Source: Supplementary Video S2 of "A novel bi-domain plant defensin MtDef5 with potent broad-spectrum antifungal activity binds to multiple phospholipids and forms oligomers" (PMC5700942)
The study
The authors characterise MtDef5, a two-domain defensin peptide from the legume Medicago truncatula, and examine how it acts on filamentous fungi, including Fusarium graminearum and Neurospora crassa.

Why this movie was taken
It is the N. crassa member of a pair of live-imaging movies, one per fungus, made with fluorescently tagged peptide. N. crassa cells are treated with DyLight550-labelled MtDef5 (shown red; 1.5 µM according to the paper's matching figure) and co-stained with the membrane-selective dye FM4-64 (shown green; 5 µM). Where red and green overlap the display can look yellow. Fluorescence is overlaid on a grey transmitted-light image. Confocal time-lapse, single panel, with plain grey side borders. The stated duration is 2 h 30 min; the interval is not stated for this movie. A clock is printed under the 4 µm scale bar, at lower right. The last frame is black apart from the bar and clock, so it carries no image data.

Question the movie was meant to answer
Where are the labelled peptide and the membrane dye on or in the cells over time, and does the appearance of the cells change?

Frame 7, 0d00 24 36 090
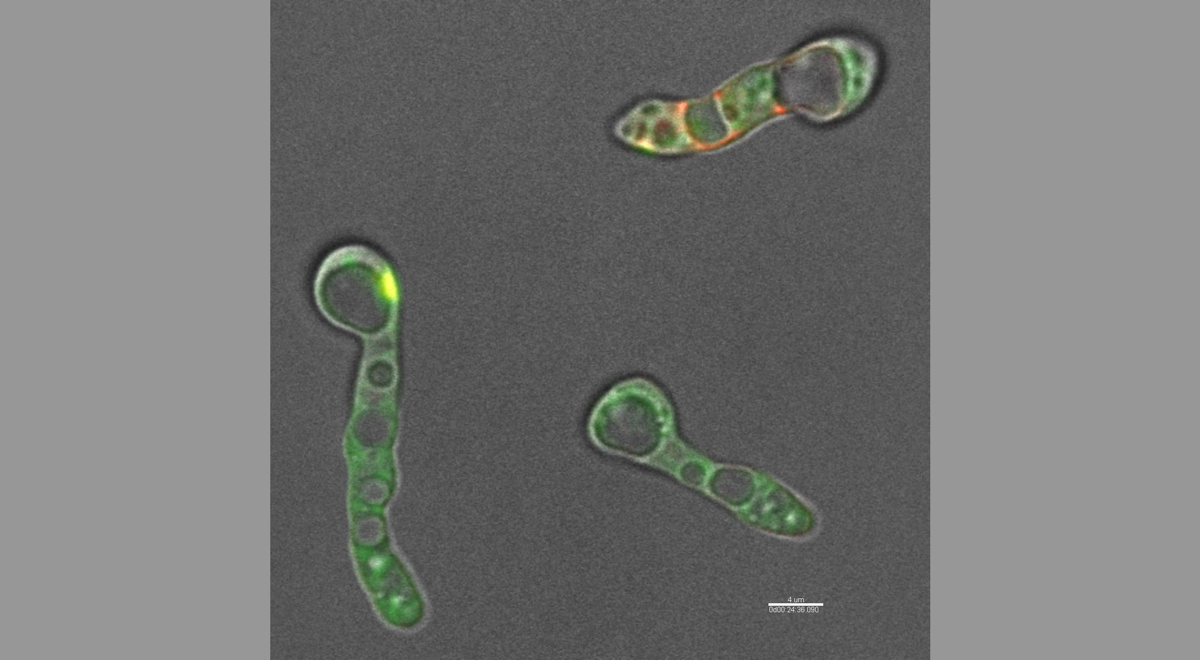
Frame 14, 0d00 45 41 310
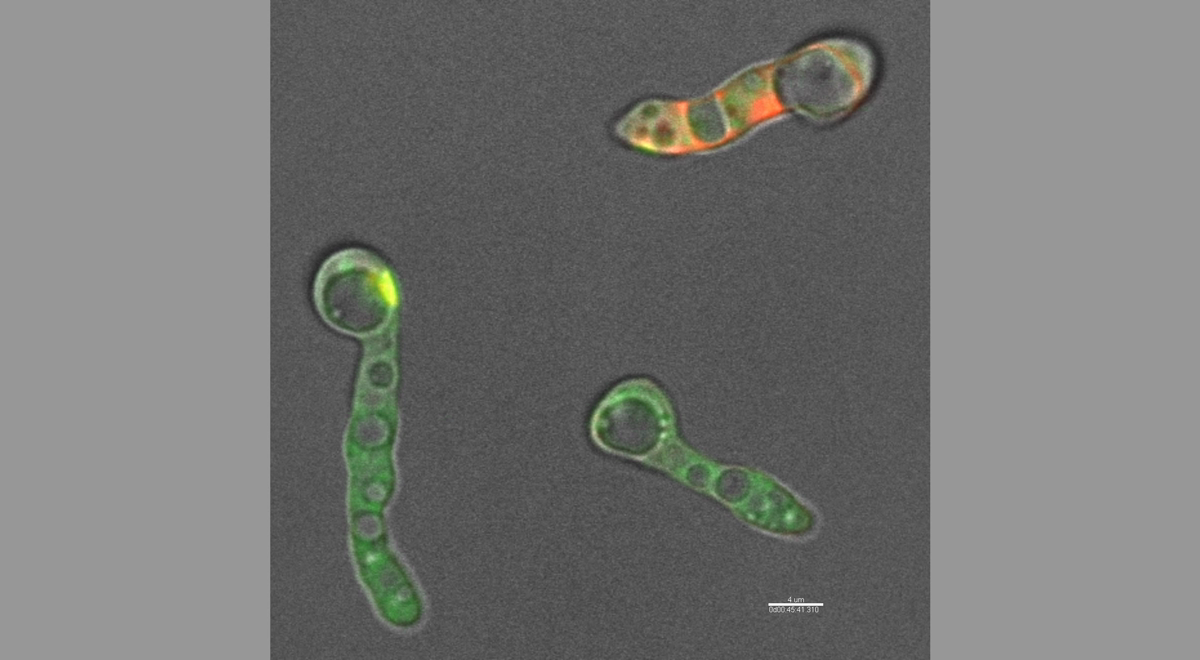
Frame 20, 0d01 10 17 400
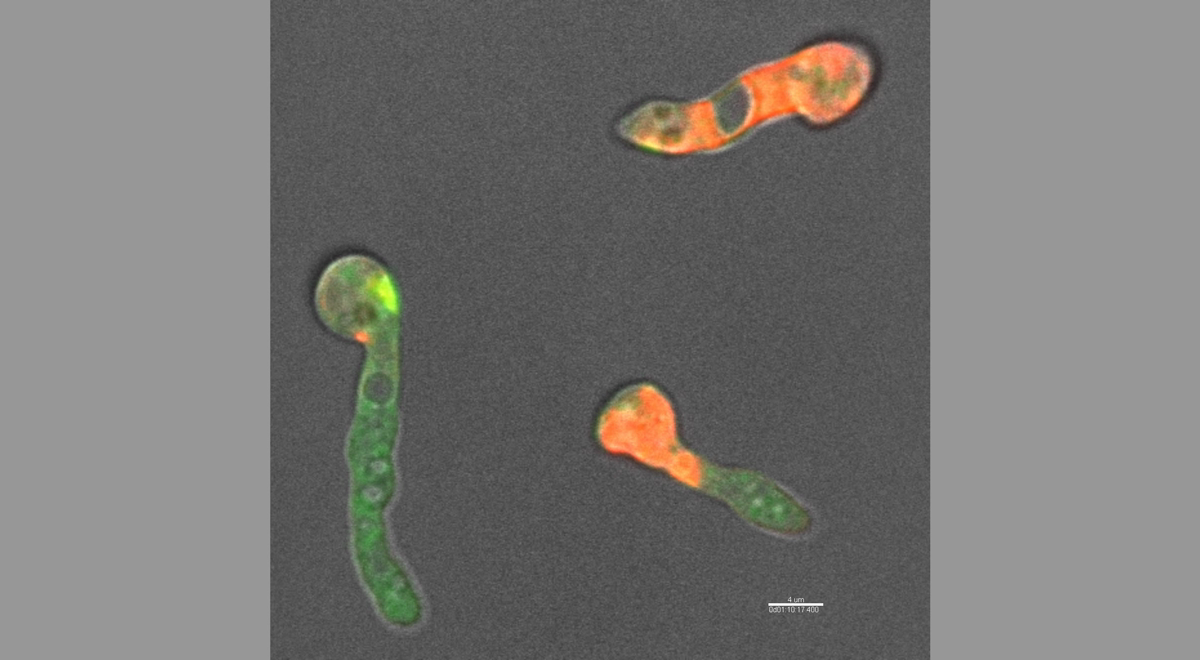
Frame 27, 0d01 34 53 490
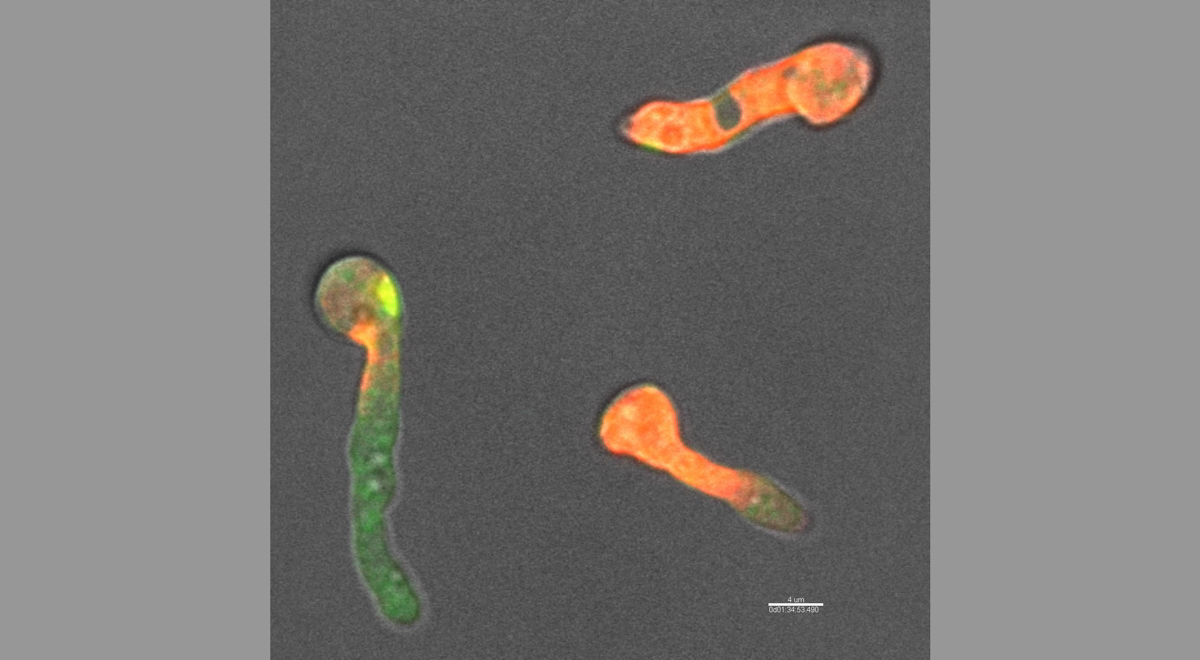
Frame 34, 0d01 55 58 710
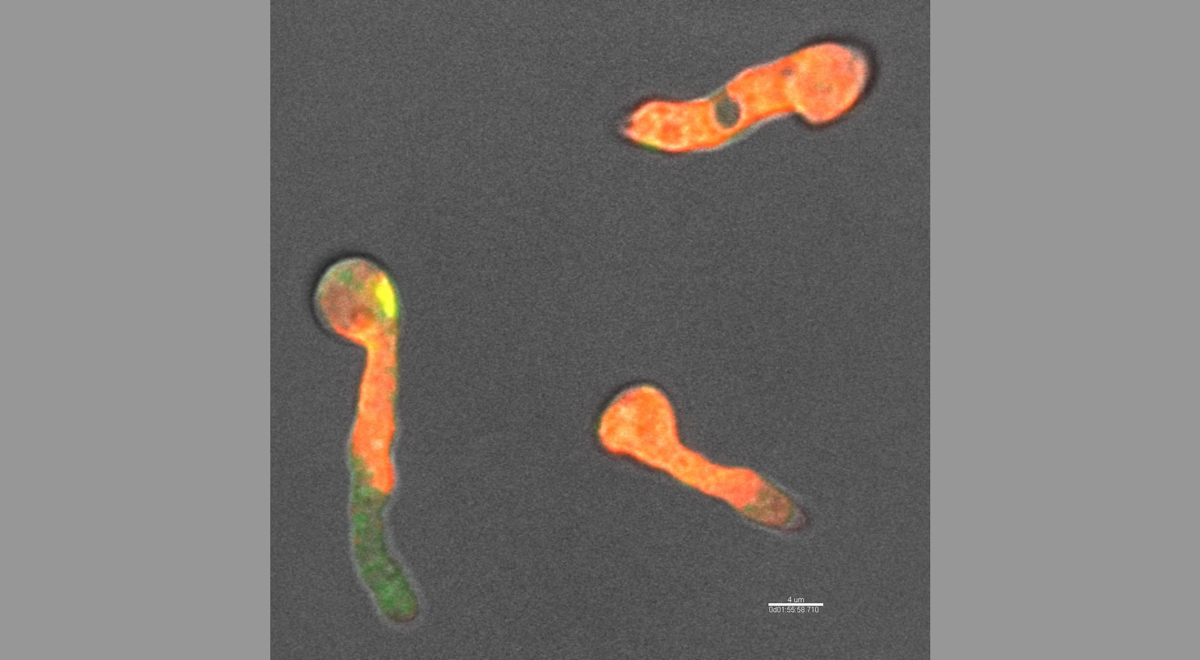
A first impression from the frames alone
First dense MtDef5 territory lies where the vacuole had just been. Seen: after collapse, the lower part of this conidium looks pale and poor in FM4-64. By frame 18 dense MtDef5 fills roughly that area with a sharp edge, while FM4-64-rich cytoplasm beside it is spared and fills later. A separate small MtDef5 spot appears at the opposite end. The first-invaded conidium also fills strongly as its vacuole vanishes. Established: Neurospora vacuoles store polyphosphate, a polyanion, with basic amino acids. Inference: released polyphosphate or other vacuolar contents could trap the cationic peptide, so vacuole rupture would create the binding sink. Against this, the longest germling's conidium also loses its vacuole but stays weakly labelled.

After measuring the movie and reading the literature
Defensin partly fills emptied vacuole area, one spore
In 1 of 3 fungal germlings the labelled defensin's first dense patch largely overlaps where a large vacuole had just collapsed; the other 2 filled first elsewhere, so the movie gives little support to the idea that vacuole contents trap the peptide.

The claim survives in 1 of 3 conidia. The tests that would show a vacuolar binding sink (polyphosphate probe, tonoplast marker, mutant, binding assay) cannot be run here, and the tests that can be run go against it.

In the shortest N. crassa germling the vacuole fills much of the conidium at 45:41. At 52:43 its rim is gone and the lower half of its area is poor in FM4-64. At 59:44 a dense, sharp-edged block of MtDef5 occupies the lower conidium. Frames 16 and 18 are repeats, so this is three time points. The old vacuole circle, 64% of the measured conidium, holds 83% of the dense red, above the 77% maximum for straight-edged patches of equal size. But only 68% of the circle is red, its upper part is weak, and a second red spot lies outside. Earlier poverty in FM4-64 predicts the red area better than vacuole position.

The other cells disagree. In the upper germling, cytoplasm beside the vacuole is densely red before rupture, and the old vacuole centre then stays at about half that level. In the longest, the vacuole disappears but the neck below fills first. Two germ-tube vacuoles of the shortest germling fade without gaining red until later. In the second N. crassa movie, peptide sits in cytoplasm around red-free vacuoles.

Local entry at the surface is an alternative, but also not a rule. In the shortest germling the three red maxima lie within about 0.8 um of surface hot spots at 52:43. Hot spots before collapse do not predict them, and hot spots do not predict the whole patch. In the longest germling the brightest surface spot produced no dense patch beside it by frame 24, while the neck filled without an earlier hot spot.

I therefore keep a modest reading: vacuole collapse and membrane failure occur close together in lysis, and peptide spreads through accessible volume. Positions and times are seen; breach, cause and chemistry are untested.

The paper reports random entry sites and vacuole burst. Figure 4B does not display the sharp patch, Figure 3 shows permeabilization only, and Supplementary Figure S3 shows nuclei. Histatin-5 in Candida already links restricted entry with vacuole expansion and collapse. What remains new is a partial spatial match in one conidium.

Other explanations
1. Released polyanion (polyphosphate) traps the peptide: about 7%. For: overlap in 1 of 3 conidia. Against: 2 of 3 conidia and 2 of 2 germ-tube vacuoles; final red is not retained in the footprint (lower 165, upper 181). The needed tests (polyphosphate probe, tonoplast marker, mutant, binding assay) cannot be run on this movie.
2. Emptied lumen is easier to occupy and organelle-rich cytoplasm lags, with no chemical trap: about 25% as the main cause of the patch shape. For: prior FM4-64 poverty gives AUC 0.90, better than vacuole position or hot spots. Against: upper conidium's old vacuole centre stays poorer; longest conidium's lumen stays weak while the neck fills.
3. Chance overlap with a vacuole that occupies most of the conidium: about 8%. Straight-edge null is exceeded, but n = 1 and footprint choice matters.
4. Display, drift or focus artefact: unlikely. Shift 2-3 px between frames 14 and 17, stable background. Red bleed-through may raise green in filled areas (inference), so FM4-64 there is not used.

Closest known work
Nearest opened: PMC2568956, histatin-5 in Candida albicans: entry at one restricted surface site, spread through cytoplasm, rapid vacuole expansion, collapse in some cells at about 10 min; enlarged vacuoles exclude peptide. Same: local entry linked with vacuole expansion and collapse. Differs: organism, peptide, fast uniform spread; no footprint filling in the passages read. Left as new: a sharp-edged first patch partly matching a collapsed vacuole, in 1 of 3 conidia.
PMC3549957 (opened): PAF26/PAF95 in N. crassa and A. fumigatus; peptide is inside intact vacuoles, which in A. fumigatus expand; here intact vacuoles exclude it.
PMC5700942 (source, opened): entry sites and vacuole burst.
Not opened, titles or abstracts only: PMC3853197 (MtDef4), PMC5872323 (NaD1), PMC5964164 (MtDef5 in bacteria). A search on defensin, polyphosphate and vtc returned no test of polyphosphate as a defensin trap in the openings shown.

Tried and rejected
Entry-site control as a rule for all cells: rejected after a check (longest germling against, upper not shown), so its probability was lowered. Distance to rim spots at frames 12, 14 or 15 did not beat random rim points for the whole red area; frame-14 spots did not match the maxima. The automatic FM-dark mask (1,564 px) was smaller than the visible vacuole rim, so a hand-fitted circle was used beside it. Early whole-cell masks were unreliable at frame 1 and unused. Germ-tube vacuole loss was judged by eye plus falling grey contrast (8.0 to 3.8 and 7.1 to 4.3, frames 14 to 17), without a tonoplast marker.

